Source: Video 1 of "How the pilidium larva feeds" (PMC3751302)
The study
The authors use high-speed video of restrained, lab-reared pilidium larvae of the nemertean worm Micrura alaskensis, mostly two to four weeks old, to work out how this larva collects small planktonic algal cells. The larva is hat-shaped, with anterior and posterior lobes and two lateral lappets; it swims with its apical tuft leading.

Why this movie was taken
It is part of the basic description of the larva's outer ciliation. It is a single-panel, unstained, transmitted-light (DIC) view of a live, untreated larva, focused in the mid-sagittal plane at the posterior lobe. The bracket marked "pcb" shows the primary ciliated band, which runs along the larval margin; the rest of the outer surface is larval epidermis. An arrowhead marks a point of interest in the opening frames. Recorded at 500 frames per second (2 ms per recorded frame), played at 30 per second, about 16x slowed. The file has 600 frames but only about 300 distinct ones, so some are repeated. No clock is printed. Scale bar 18 µm.

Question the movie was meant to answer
What do the cilia on the outer epidermis and in the primary ciliated band look like, and how does each kind move, if at all?

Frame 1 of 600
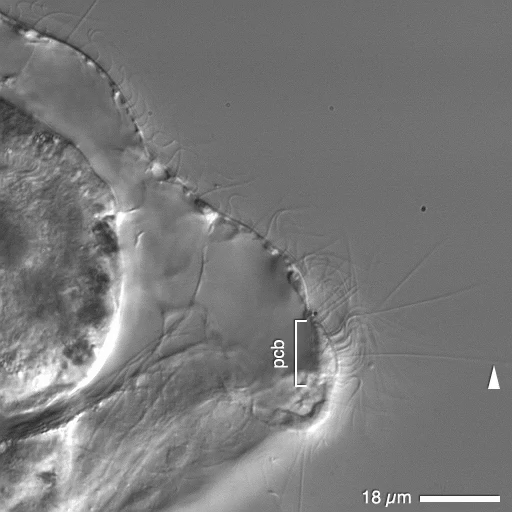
The posterior lobe of this pilidium is a thin ciliated epidermis stretched over a clear, probably gel-filled blastocoel. Slender strands cross that space and converge into bundles, probably muscle and mesenchyme cells that let the larva bend its lobes. The large granular body deeper in is probably the thick-walled stomach. Dark clumps lie along its wall; they may be food remains, since stomachs of this species gather pigment while feeding on Rhodomonas (PMC3014920).

Two ciliary fields share this surface. The epidermal cells show sparse, separate cilia, many curved or hooked, as expected of cilia caught mid-beat. At the margin, the primary band cells carry a dense array whose shafts lie stacked in parallel S-bends and then fan outward, some as straight shafts well over 20 µm long. In planktonic larvae generally, dynein-driven bending in such bands moves water, with neighbours beating slightly out of phase. The stacked bends fit that pattern, but one frame cannot show beating.

The process at the arrowhead reaches over 30 µm beyond the lobe and is nearly straight. It could be one more band cilium caught straight in its stroke, or a stiff sensory cilium: in this species the band is known to include regularly spaced sensory collar cells, each with a single cilium (PMC5655816). At 2 ms per recorded frame, the movie should separate beating cilia from those that hold still or are only pushed by flow.

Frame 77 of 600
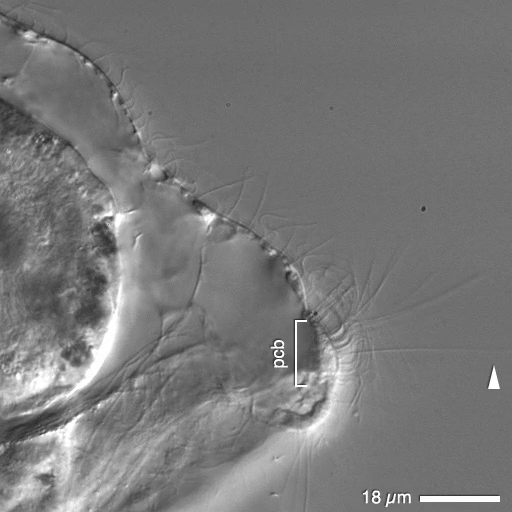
Both ciliary fields are actively beating while the lobe that carries them holds still. Over roughly 150 ms (every frame here is a new image), the epidermal cilia change between hooked, swept-over and nearly straight shapes. In the primary band, straight shafts sweep from the apical side outward and then away from the apex, many degrees in each 2 ms step. That fast, extended sweep is the effective stroke, and it agrees with other work in which this band beats toward the vestibule and drives the swimming current (PMC5655816). A tight stack of parallel bends keeps its place near the base, so closely packed neighbours are probably slightly out of phase. The gut outline and blastocoel strands barely move, so muscle contraction is not carrying the cilia around.

The long process at the arrowhead behaves differently. It stays extended and almost straight, tilts about 2 µm toward the epidermal side, yields about 2 µm away from the apex as a bout of band cilia sweeps across it, and then recovers. It never makes a stroke of its own, which fits a non-beating cilium rocked by its neighbours or their flow. A sensory role remains a guess from known anatomy. The specks outside the larva stay fixed, probably on the optics or glass, so they do not show still water.

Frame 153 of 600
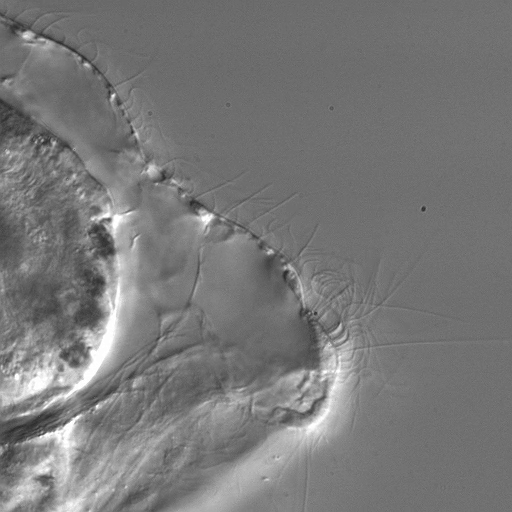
The effective strokes of both ciliary fields now show their direction, over another roughly 150 ms. On mid-lobe, neighbouring epidermal cilia rise straight and almost parallel, then lean over together toward the band within about 20 ms. Afterwards they bow, and hooked shafts lie close to the surface on the way back. Straight effective strokes toward the band and low, hooked recovery strokes would push water from apex to margin. Cilia nearer the apex are hooked at the same moment, so sparse neighbours share a phase only locally, perhaps through hydrodynamic coupling.

At the epidermal edge of the primary band, cilia repeatedly curl into nested hooks, probably recovery strokes, beside straight shafts that sweep away from the apex. The stacked bends near the base tighten and spread without disappearing. This coexistence of shapes fits closely packed cilia at staggered stages of the beat.

The long process marked earlier bows gently near its base and tilts by only a couple of micrometres distally, never hooking, while neighbouring long shafts fan and sweep. That strengthens the case for passive deflection of a non-beating cilium set among beating ones.

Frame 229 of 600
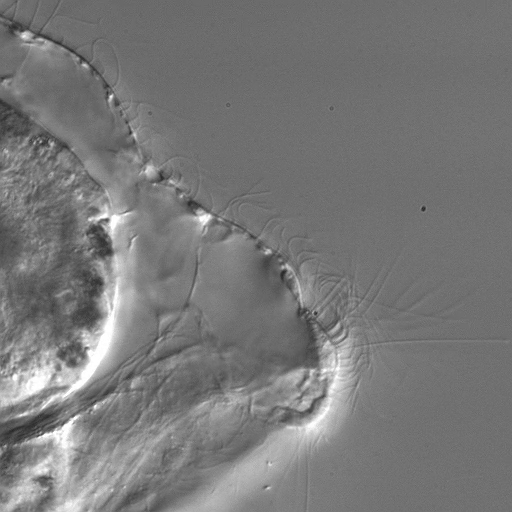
The mid-lobe epidermal cilia complete about one full beat in this interval, roughly 150 ms, which puts their rhythm at 6–7 beats per second. The straight shafts bow over with tips trailing toward the band, fold back through low hooks, and then rise and sweep again. In the second half they straighten in turn, first those nearer the band and then others closer to the apex, while immediate neighbours still move almost together. The stroke therefore passes along the sheet with a lag between groups, here against the direction of the effective stroke. One passage does not show that this order is fixed.

In the primary band, cilia gather into a sheaf and spread at a similar rhythm, near 6 beats per second. Their tips form a stepped row of nearly parallel shafts beyond the stacked bends, as expected if neighbours lag one another slightly. The long process keeps its slight basal bow and makes only small ripples, well under a micrometre, as band cilia pass it.

Fine striations in the gut shift while its outline and dark clumps hold still. They may be beating gut cilia, but they are too faint in single frames to be sure.

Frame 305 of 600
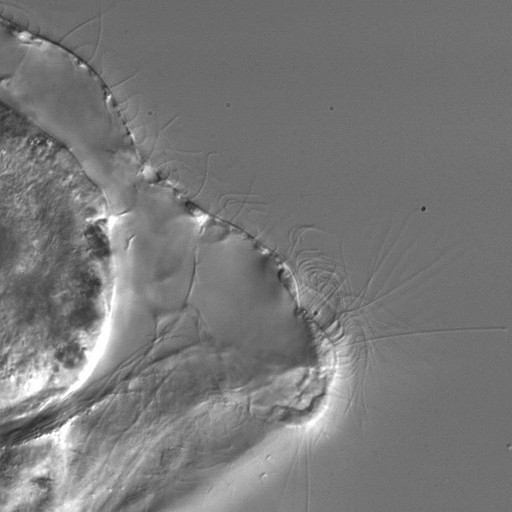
The beating cilia move water past the margin, and a small particle traces the flow. It comes into focus on the apical side of the band's fan and is swept outward and away from the apex at about 0.8 mm per second, alongside band cilia in their effective stroke. Once clear of the cilia it slows to about 0.2 mm per second, covering some 50 µm in roughly 140 ms. The fast phase beside the sweeping shafts points to the band as the main driver there, though the epidermal cilia beat in the same sense and may add to it. The direction suits a larva that swims apex-first, held in place.

The particle crosses the line of the long process slightly out of focus, and the process does not visibly respond, so they probably did not touch.

The mid-lobe epidermal cilia go from bowed to straight and parallel, then bend again by the end, as repeated stroke and recovery produce. The band cilia show nested loops at the epidermal edge beside a wide fan of extended shafts, while the stack at the base persists. The long process stays steady, then tilts about 2 µm toward the epidermis with a clearer basal bow.

Gut striations keep shifting against stationary dark clumps, strengthening the case for beating gut cilia.

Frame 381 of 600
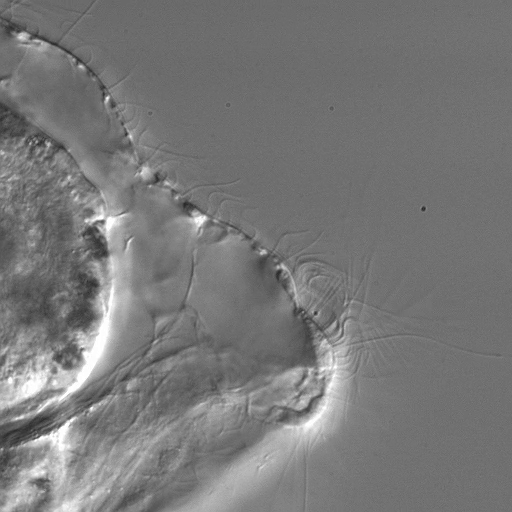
The long process beside the primary band bends sharply for the first time, so I would now call it flexible rather than simply stiff. It stays nearly straight for roughly 110 ms, tilting a little toward the epidermal side and partly back. Then band cilia in their effective stroke sweep onto it from the apical side. Its middle gives way first, close to where the swept shafts meet it, while its outer end still points along the old line. Over about 30 ms the tip follows, swinging some 7 µm away from the apex. A bend that starts part-way along, where neighbours sweep onto it, is what a push from outside would produce. A rare active bend of its own is less likely but not excluded.

The other fields continue as before. Mid-lobe epidermal cilia pass from straight, crossing shafts to low curves trailing toward the band, while band cilia alternate between sheaf and fan.

Striations in the gut change direction and spacing beside unmoving dark clumps. The motion is confined to a ring around the lumen, so beating cilia lining the gut are now the likeliest explanation.

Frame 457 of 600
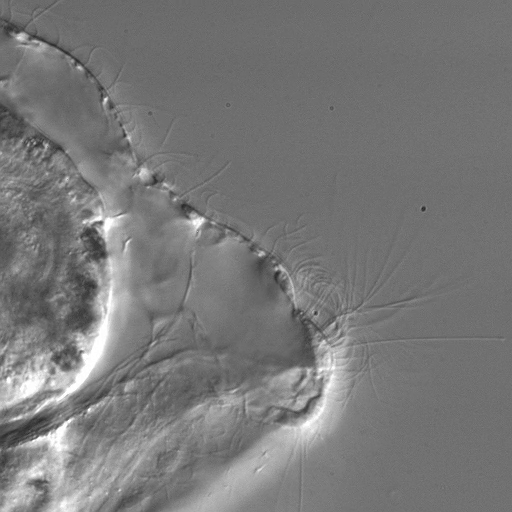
The long process beside the primary band recovers quickly from its bend, as an elastic shaft would once the load on it eased. It is nearly straight again about 25 ms later, with its tip sprung back some 6 µm toward the epidermal side, as the last band cilia sweep clear of it. It drifts about 3 µm further that way, then swings back some 5–6 µm away from the apex over the last 50 ms or so, staying almost straight. That swing comes as band cilia in their effective stroke fan down from its apical side and some come to lie along it. It also follows the sharp bend by about 160 ms, one beat of the band. The same sweep accompanied the sharp bend, so the band's stroke, or its flow, probably pushes the process away from the apex once per beat, more strongly on some beats than others.

The epidermal cilia remain out of step along the lobe: by the end one mid-lobe shaft stands straight beside neighbours still curved. Gut striations re-form as arcs while the dark clumps stay put, consistent with continued beating there.

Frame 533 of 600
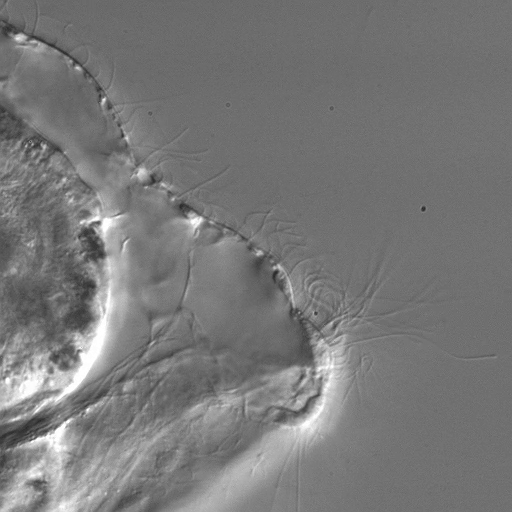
The long process beside the primary band bends a second time, so the earlier bend was not a one-off. It first tilts about 6 µm toward the epidermal side and holds there, nearly straight, while band cilia stand in an upright fan. Over the last 45 ms or so it is pressed into a shallow S and its tip swings roughly 10 µm away from the apex, as one band cilium after another sweeps down across it. Its middle bends first while the outermost part trails, as expected of a flexible shaft pushed part-way along against water drag. This is the third deflection in a row at intervals of about 160 ms, the beat period of the band, and each comes with the band's effective stroke. That timing makes passive deflection by the band the best reading, though a process beating in step with its neighbours cannot be ruled out by timing alone.

The epidermal cilia still mix straight, crossing and curved shapes, out of step along the lobe. Gut striations fade and re-form beside motionless dark clumps, consistent with continued ciliary beating.

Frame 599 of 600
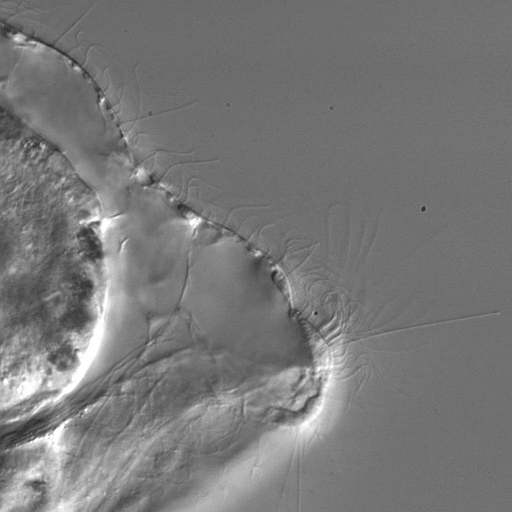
The long process beside the primary band recovers from its second bend in steps and then holds still. Over about 75 ms its tip returns roughly 10 µm toward the epidermal side, with small jerks and fresh dents as more band cilia come down onto it. The last of them passes about 55 ms into this interval, and the shaft is straight some 20 ms later. The first recovery also took about 20 ms after the last visible sweep, so the slower return here reflects more pushes, not a slower shaft. Elastic return of a flexible, non-beating cilium explains both. It then stays straight and still for the last 50 ms or so, while band cilia beside it curl into tight nested bends and recover.

Mid-lobe epidermal cilia pass from straight, crossing shafts to a series of hooks with tips trailing toward the band, while others nearer the apex stay straight, still out of step. The gut striations fade while the dark clumps hold still.

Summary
Two motile ciliary fields cover this posterior lobe: sparse, separate cilia on the thin epidermis, and a dense, longer array on the primary band at the margin. Both beat throughout, over about 1.2 s (600 different images, taken as 2 ms each). The gut and lobe shift by only 2–4 µm, too slowly to explain the ciliary motion.

Epidermal cilia sweep straight toward the band and return hooked and close to the surface. Neighbours often move together while more distant groups are out of step. Band cilia sweep as extended shafts away from the apex, then curl back, keeping stacked bends near their bases, so closely packed neighbours are probably slightly out of phase. Near 470 ms one particle is swept away from the apex at about 0.8 mm per second beside the band's stroke, then slows to about 0.2, which shows the flow they drive.

A process over 30 µm long behaves differently. It stays nearly straight at first, then is deflected away from the apex near 740, 900 and 1,050 ms, sharply bent the first and last time. Each deflection coincides with band cilia sweeping onto or alongside it. After the two sharp bends it straightens within about 20 ms of the last sweep. It is flexible and shows no clear stroke of its own.

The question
The movie answers this well for the two fields. Epidermal cilia are sparse in this section, roughly 12–15 µm long when straight, and beat at about 6–7 per second on mid-lobe and nearer 5 toward the apex (frames 145–160 and 190–235). Band cilia are dense, extend about 25 µm or more, and beat at about 6 per second as a staggered array with stacked bases and fanned tips (frames 235–245 and 366–394). Bands of another species' pilidium averaged about 10 beats per second (PMC6617912). The effective stroke runs away from the apex in both fields, in agreement with other work on this band (PMC5655816).

The movie also shows a third kind of projection, the long process, which does not beat with its neighbours but is pushed by them (frames 362–394, 436–466 and 510–572). Known anatomy offers a candidate: monociliated sensory collar cells sit among the band cells in this species (PMC5655816), and in another pilidium such cells connect to the nerve along the margin (PMC3670813). The movie does not show the cell body or any sensing. One optical section does not give the wave direction along the band.

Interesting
1. The long process stays put while cilia around it beat, and yields about once per band beat in the second half, by up to 10 µm. A sensory cilium there would feel its own band's stroke constantly, so it may have to tell algae from that background. Its deflections grow after it has leaned toward the epidermal side, further into the sweep, or into the focal plane. Confidence is high for the deflections, moderate for passive pushing and low for the sensory role. Arresting the band cilia locally, or touching the process with an algal cell while recording the band, would test this.

2. Other straight processes extend from the underside of the lobe and keep nearly the same place in frames 1 to 599, though one of them bows at times. The larva may carry non-beating cilia on both faces of the margin, perhaps to detect algae. Confidence is moderate that they persist and low on function. Touching them with algal cells while filming band cilia would test this.

3. Striations move in a ring around the gut lumen while dark clumps along the wall outside that ring hold still. Cilia probably beat on the lining, and the clumps are probably held in or against the wall cells rather than carried in the lumen. Confidence is moderate. Focusing on the gut lining and feeding fluorescent algae would test this.

